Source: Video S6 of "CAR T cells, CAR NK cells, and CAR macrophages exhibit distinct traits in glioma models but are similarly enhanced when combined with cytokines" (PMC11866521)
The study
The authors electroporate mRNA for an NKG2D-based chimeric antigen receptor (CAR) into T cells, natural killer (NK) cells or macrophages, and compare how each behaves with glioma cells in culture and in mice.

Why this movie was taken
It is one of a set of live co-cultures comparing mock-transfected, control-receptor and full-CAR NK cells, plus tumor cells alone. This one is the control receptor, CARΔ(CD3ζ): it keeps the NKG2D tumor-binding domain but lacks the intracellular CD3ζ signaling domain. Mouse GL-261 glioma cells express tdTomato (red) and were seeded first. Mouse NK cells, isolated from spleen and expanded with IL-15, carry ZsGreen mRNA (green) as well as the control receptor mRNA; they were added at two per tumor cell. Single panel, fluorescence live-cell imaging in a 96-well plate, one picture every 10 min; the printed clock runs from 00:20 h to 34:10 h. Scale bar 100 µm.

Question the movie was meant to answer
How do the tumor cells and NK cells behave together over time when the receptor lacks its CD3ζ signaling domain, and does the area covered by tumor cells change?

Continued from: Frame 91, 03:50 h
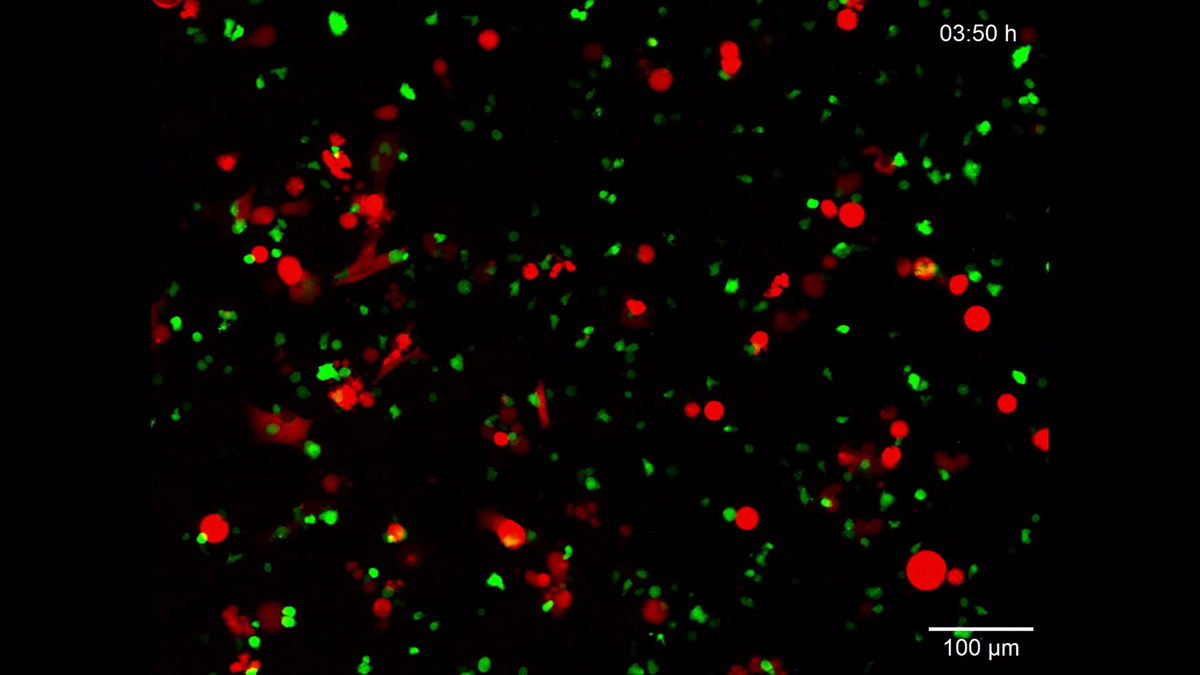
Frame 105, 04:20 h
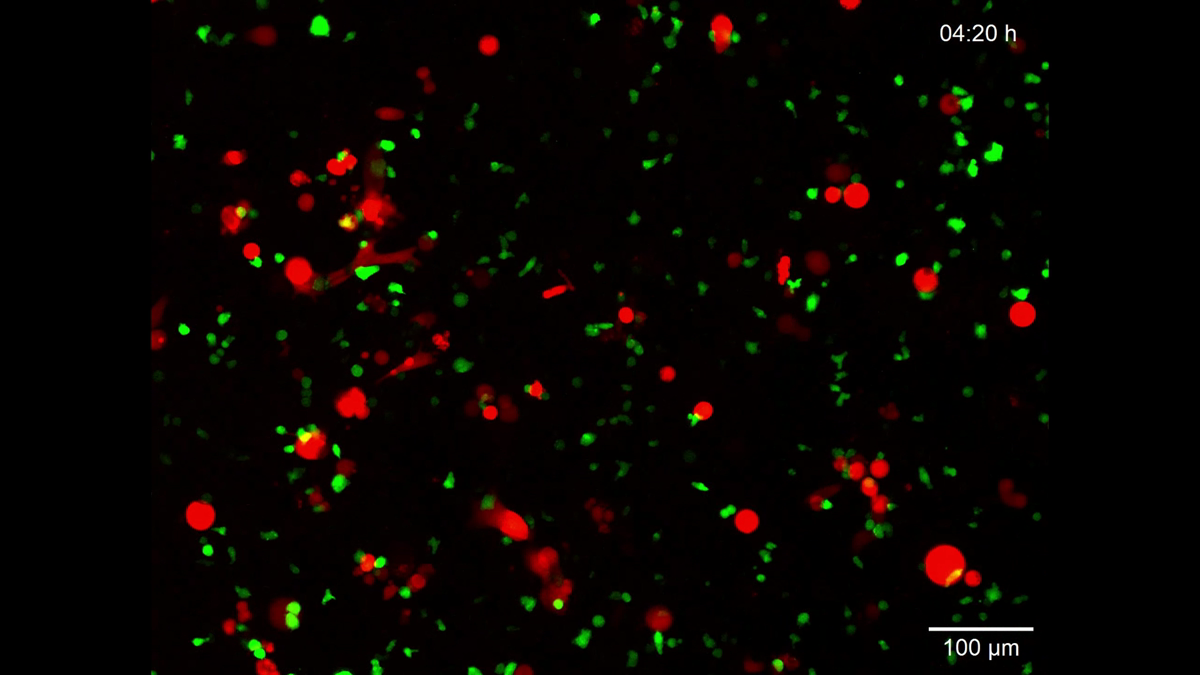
NK attack has caught one of the last broad glioma cells. The lower-left target under an NK cell stays spread through 04:00, contracts to a taper by 04:10 and is a compact body with several NK cells around it by 04:20. The mid-field tapered cell also rounds up, with an NK cell overlapping it. By contrast, a branched cell in the upper-left group lengthens its arms despite adjacent NK cells, so some adhesion and cytoskeletal control survive.

Cells hit earlier continue from blebbing to swelling: the dim lobed mass above the large sphere resolves into separate smooth spheres, with tdTomato still inside. Two right-edge spheres leave view while a nearby one shifts by several tens of µm, favoring drift of unattached bodies over lysis there.

My disengagement reading at the huge sphere is weakened: NK cells are back at its rim by 04:10 and one overlaps it by 04:20, so contacts with dying targets may simply turn over.

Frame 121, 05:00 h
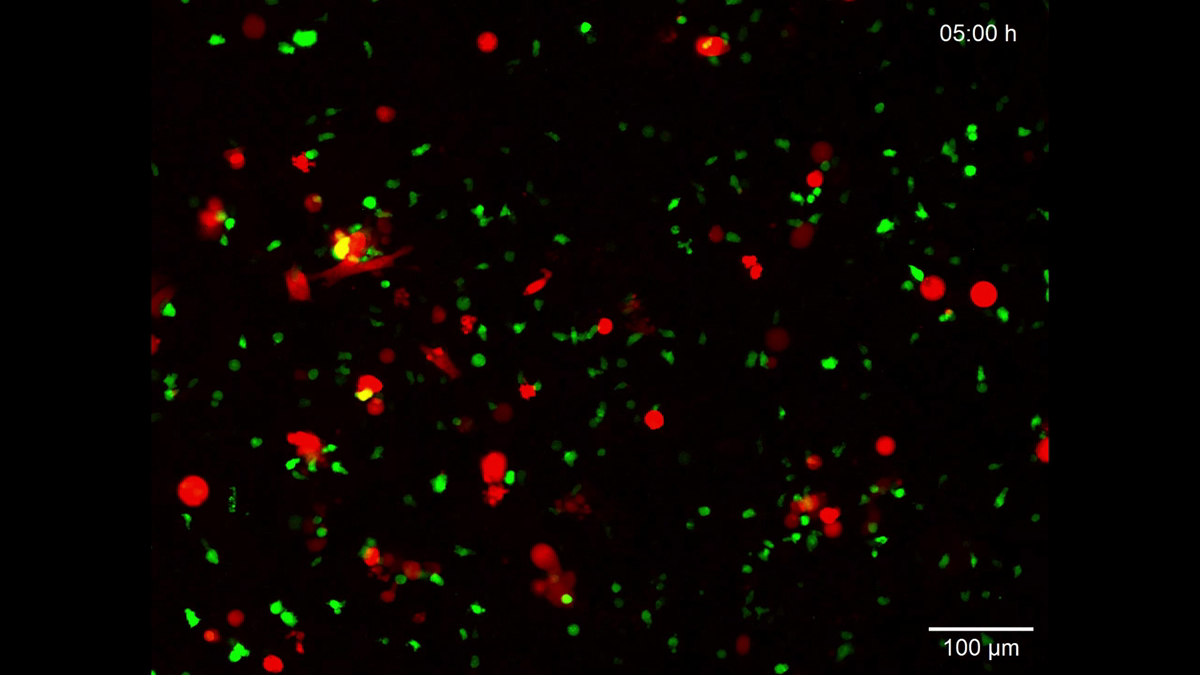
NK attack continues on the last attached glioma cells, while dying ones leave the culture floor; tumor-covered area falls from about 49% of its starting value at 04:20 to about 37% by 05:00. In the lower middle, a tapered target still broad under an NK cell at 04:30 is compact by 04:40, then sheds a cluster of blebs from 04:50. The bright upper-left cell also breaks into lobes with NK cells pressed against it.

The branched cell there draws its arms into one long spindle but stays attached after an NK cell crosses it, so this contact has not triggered collapse. The round body beside it turns angular, perhaps re-spreading, or perhaps a sphere moved off a flatter cell. The left mid-field tapered cell swings its tail around, so it may also be alive.

The huge sphere by the scale bar holds its tdTomato through 04:50, then disappears by 05:00. Its small companion vanishes too and a bright body appears at the right edge, which makes detachment at least as likely as lysis. Two other spheres are lost, so falling tumor area cannot be read purely as rupture.

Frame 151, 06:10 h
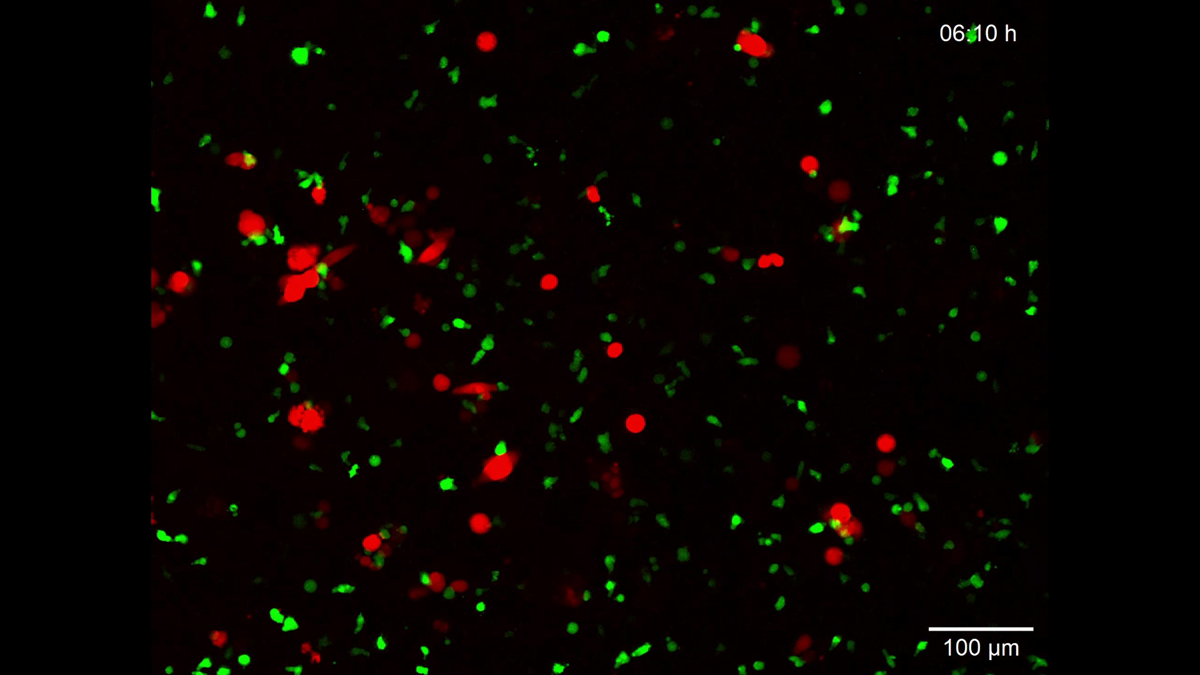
The culture is now losing its most swollen glioma cells, and at least one seems to burst where it lies. The lower-middle mass, newly smoothed into one large sphere, is bright with NK cells on its rim at 06:00; by 06:10 only a dim, ragged remnant marks its place, as expected if the membrane ruptured and tdTomato escaped. The two big right-hand spheres, the lower-left one and one left of mid-field also go between 05:50 and 06:10, but leave no obvious remnant. The lower-left one had swung about 50 µm to the edge and back between 05:30 and 05:50, so it was loose and may simply have floated away.

The upper-left spindle stays extended through 05:50 despite NK contact, then gives way to compact lobes, a short taper and a separate tapered body near its former tip. Probably the spindle contracted or neighbouring cells separated; its resistance was at least partly delay.

Some cells may be recovering. The lower-middle cell that contracted at 04:40 stays bright and round, while the bleb cluster it shed becomes a small smooth sphere of its own by 05:30; by 06:10 the cell has pointed ends, with an NK cell touching it. The mid-left tapered cell contracts, then lengthens again. Small spheres can thus be fragments, unless a second cell lay beneath, and rounding alone overestimates killing.

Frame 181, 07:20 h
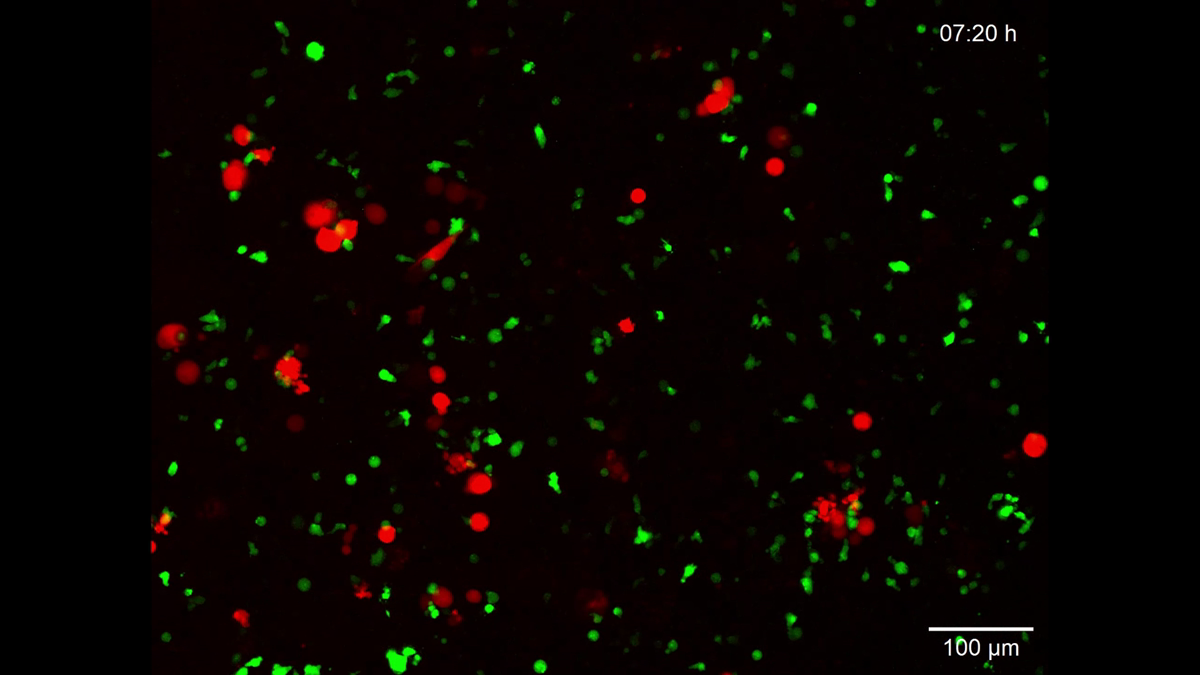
The NK cells now face very few attached glioma cells, and one that was hit earlier recovers, only to be hit again. The lower-middle cell, compact since 04:40, lengthens into a long spindle by 06:40 although an NK cell sits on its tip, so its membrane and cytoskeleton still worked and the first attack was sublethal. It then contracts by 06:50 with NK cells on both sides, and at 07:00 a blebbed mass lies beside it under a bright NK cell. By 07:20 the main body is smooth, round and still full of tdTomato, so this second collapse cannot yet be called death. The mid-left tapered cell also contracts by 06:20 and does not lengthen again. The upper-left spindle keeps its shape under repeated NK contact, as the clearest holdout.

Earlier targets keep breaking down. The upper-left lobes round into spheres, and an NK-surrounded lower-right group fragments. Three smooth spheres vanish between 06:50 and 07:10, through lysis or detachment. Bright NK cells also clump low in the culture, perhaps after activation, though IL-15-expanded cells can cluster without targets.

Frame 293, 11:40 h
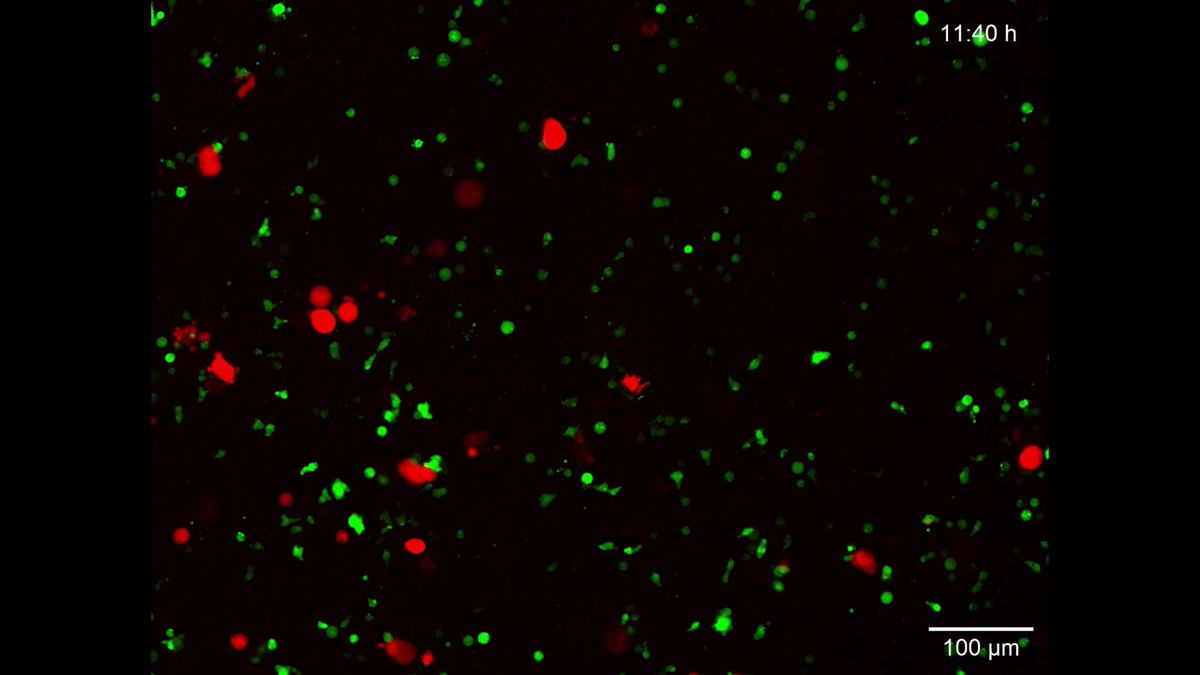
NK cells have now worn down the clearest holdout, while the lower-middle glioma cell survives its second attack and is caught a third time. The upper-left spindle shortens by 08:00 under its NK contact, is compact by 08:40, then blebs and appears to become a smooth sphere by 10:10, so its resistance was mostly delay.

The lower-middle cell that re-spread at 06:40 can be followed as the same body: it sits smooth and round until about 08:40, tapers from about 09:50, and is long-tailed from 10:40 to 11:20 although bright NK cells repeatedly lie on it. By 11:30 it has contracted again, and at 11:40 it is compact and lobed with an NK cell attached. In cytotoxic T cells, damage from a single perforin hit fades with a half-life near one hour unless further hits follow soon (PMC8410835); hits hours apart would leave time for such repair, though NK hits were not measured there.

The upper-left cluster fragments by 10:50 and is three smooth spheres by 11:40. Two ragged bodies, at mid-left and mid-field, shrivel without swelling for hours, suggesting more contained, apoptosis-like death. Much tumor material is lost, especially at lower right, through lysis or drift. More NK cells look round, perhaps less motile with few targets left, or declining.

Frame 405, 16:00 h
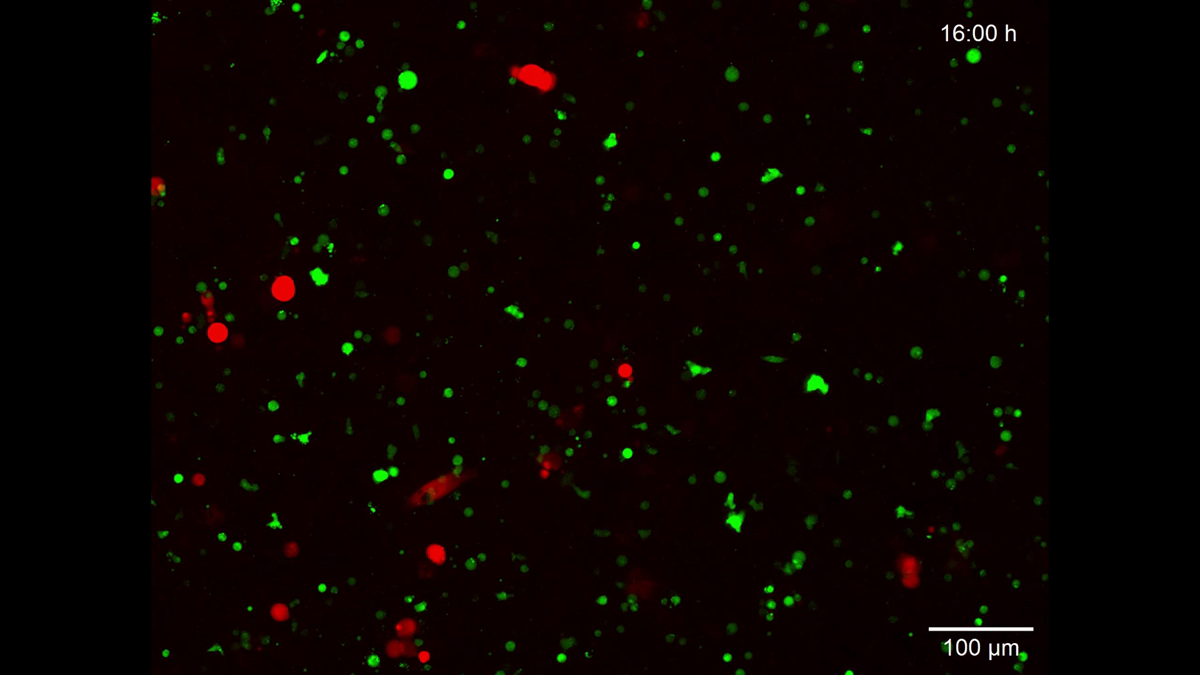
The NK-glioma contest is now slow: a few residual targets break down or resist, while NK cells lose motility. About 60% of NK cells are round by 16:00, against about 30% in the first hours, and more of them stay put between pictures. Mock and full-CAR NK cells round up on the same schedule in their own wells, so time in culture, perhaps with IL-15 shortage, explains this better than the receptor.

The most telling survivor is again the lower-middle glioma cell. From 12:50 to 14:40 it is a round body beside a blebbed cluster, with NK cells on both; the cluster is gone by 15:00, and the cell then stretches into a tapered spindle by 16:00 with NK signal still on it. This is its third recovery, so its membrane and cytoskeleton survived every hit so far. The top cell, touched by an NK cell at 12:20, turns lobed and stays so, its fate open.

I called the two ragged bodies contained, apoptosis-like deaths; both later smooth into spheres, the mid-left one by 13:50, so secondary swelling is likelier. The upper-left spheres fall from three to one by 13:50. The right-edge sphere slips out of view at 13:00 and is back by 13:10, so some losses are only drift.

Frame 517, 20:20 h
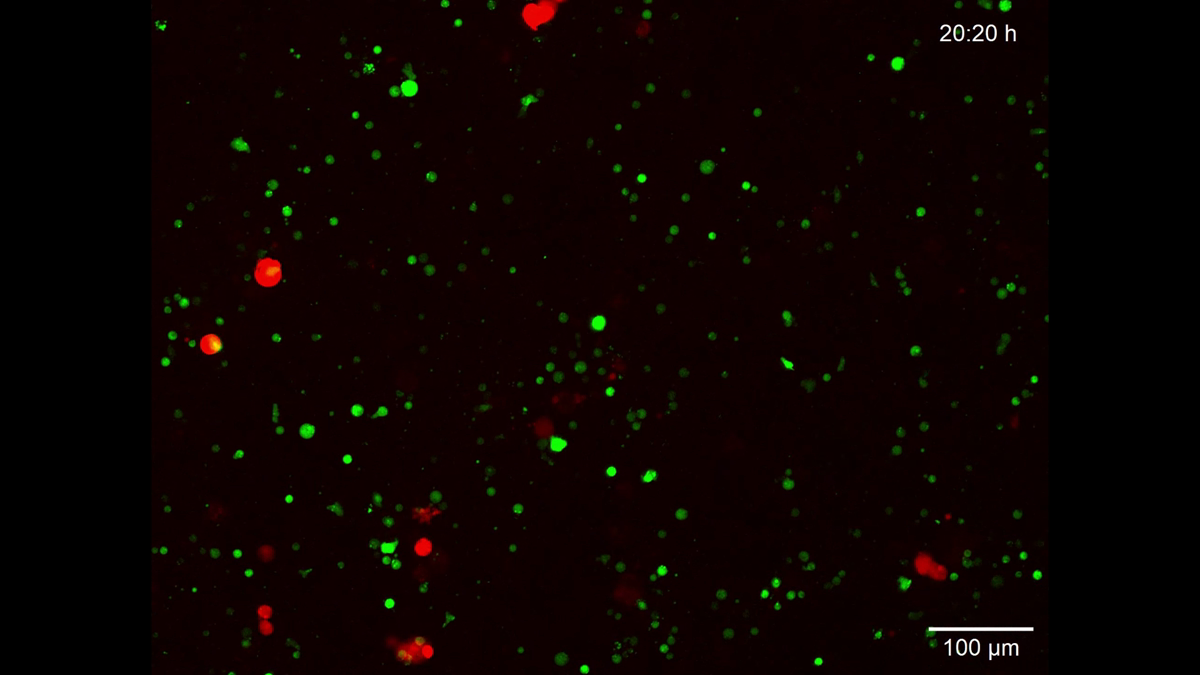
NK cells are still able to kill late in the co-culture, even though many are round and fewer look actively irregular. The clearest case is a smooth sphere below the lower-middle survivor, which had kept its tdTomato for hours: it dims slightly by 18:00, an NK cell lies on it at 18:10, and by 18:40 it has lost about four-fifths of its signal without leaving its place. That is membrane failure, not drift, though the leak may have begun before the visible contact.

The survivor itself lengthens further by 17:20, gives up a dim upper part by 17:40, and is still a spindle at 18:10 with NK cells at its lower end. It collapses by 18:20, blebs by 18:40 and is lobed under a bright NK cell at 19:00. By 20:20 only a small bright sphere and a dim, ragged remnant lie there, so after several recoveries this hit probably is lethal.

The top body is a row of three rounded parts at 16:40-17:00 and later lobed or branched, so it is more likely a small cluster than one cell; it drifts toward the edge under NK contact.

Both left-hand swollen glioma cells acquire NK signal within their outlines, the upper from 16:40 and the lower on and off from 19:20. The upper patch shifts position but stays inside the outline, fitting crawling over the target or cell-in-cell entry, which this view cannot separate. Both keep bright tdTomato for hours, so swelling alone is a poor sign of imminent rupture.

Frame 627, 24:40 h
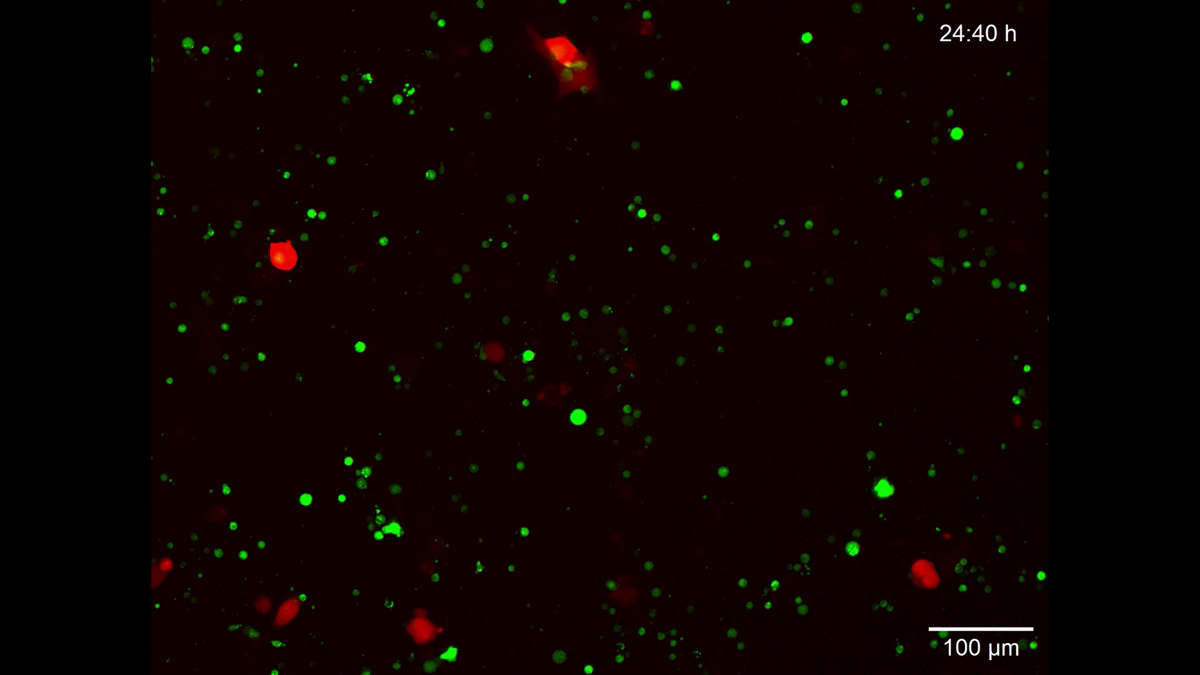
The balance now tips slightly back toward the surviving glioma cells, as NK pressure weakens. In the top cluster at least one cell is almost certainly alive: a dim part lengthens from beneath a bright, compact body after 22:30, extends a thin tail by 23:50 and is broadly spread by 24:40, despite NK signal overlying the pair. Spreading needs adhesion and actin-driven protrusion, so its long rounding was not death. At lower left, two touching round bodies become one compact body by 21:40 and a tapered spindle by 22:40; it rounds briefly at 24:00 and is tapered again by 24:20, another sign of a working cytoskeleton.

Killing or loss has not stopped. The small bright sphere left by the long-lived lower-middle cell is gone by 20:50 and its ragged remnant by 21:00, so that survivor is finally lost. The lower of the two swollen left-hand cells, its NK signal already gone, disappears by 22:30, through lysis or drift. Its upper partner keeps its tdTomato but grows knobby protrusions, so "swollen" no longer describes it well.

Most NK cells are round, and some lower-left ones look fragmented, probably dying. A few bright ones still change shape, so some remain motile.

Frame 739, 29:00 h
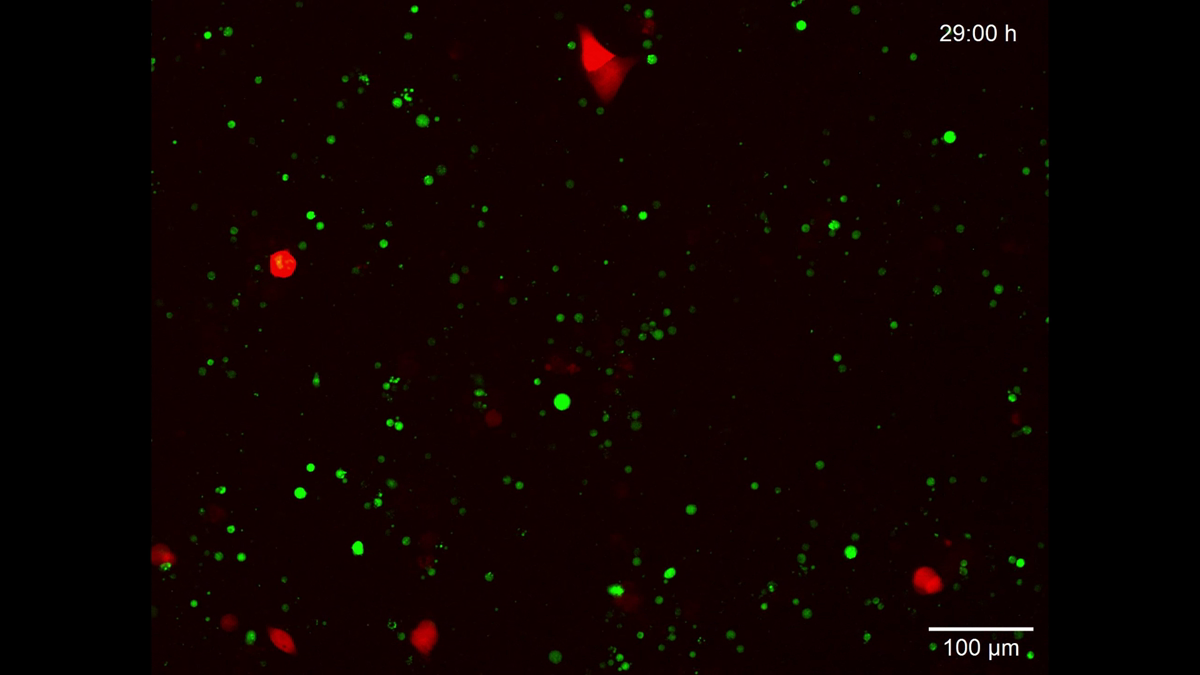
The surviving glioma cells change shape but hold rather than extend their ground: tumor-covered area stays near 8% of its starting value from 24:40 to 29:00, and no clear new kill is visible. The top pair draws in to a compact oval by 26:00, then re-spreads by 27:30. By 29:00 a sharp border separates a bright, pointed part from a dimmer one, as between two abutting cells, and the NK signal no longer overlies them; they may be daughters, though no division is seen and their tdTomato differs. The lower-left spindle also rounds by 25:20 and is tapered again by 29:00, so its adhesion and cytoskeleton probably still work.

The upper swollen left-hand cell loses its knobs by 26:50. The NK signal within its outline looks broken into spots by 29:00, perhaps an NK cell degraded inside it, or fragments lying on top.

NK pressure is weak because few NK cells still move: the visible ones have fallen to about 95, from about 160 early on, some perhaps only by losing ZsGreen, and three quarters of them are round and stay largely in place between pictures. A few bright, irregular ones keep crawling, and one reaches the right edge by 27:30 and leaves view.

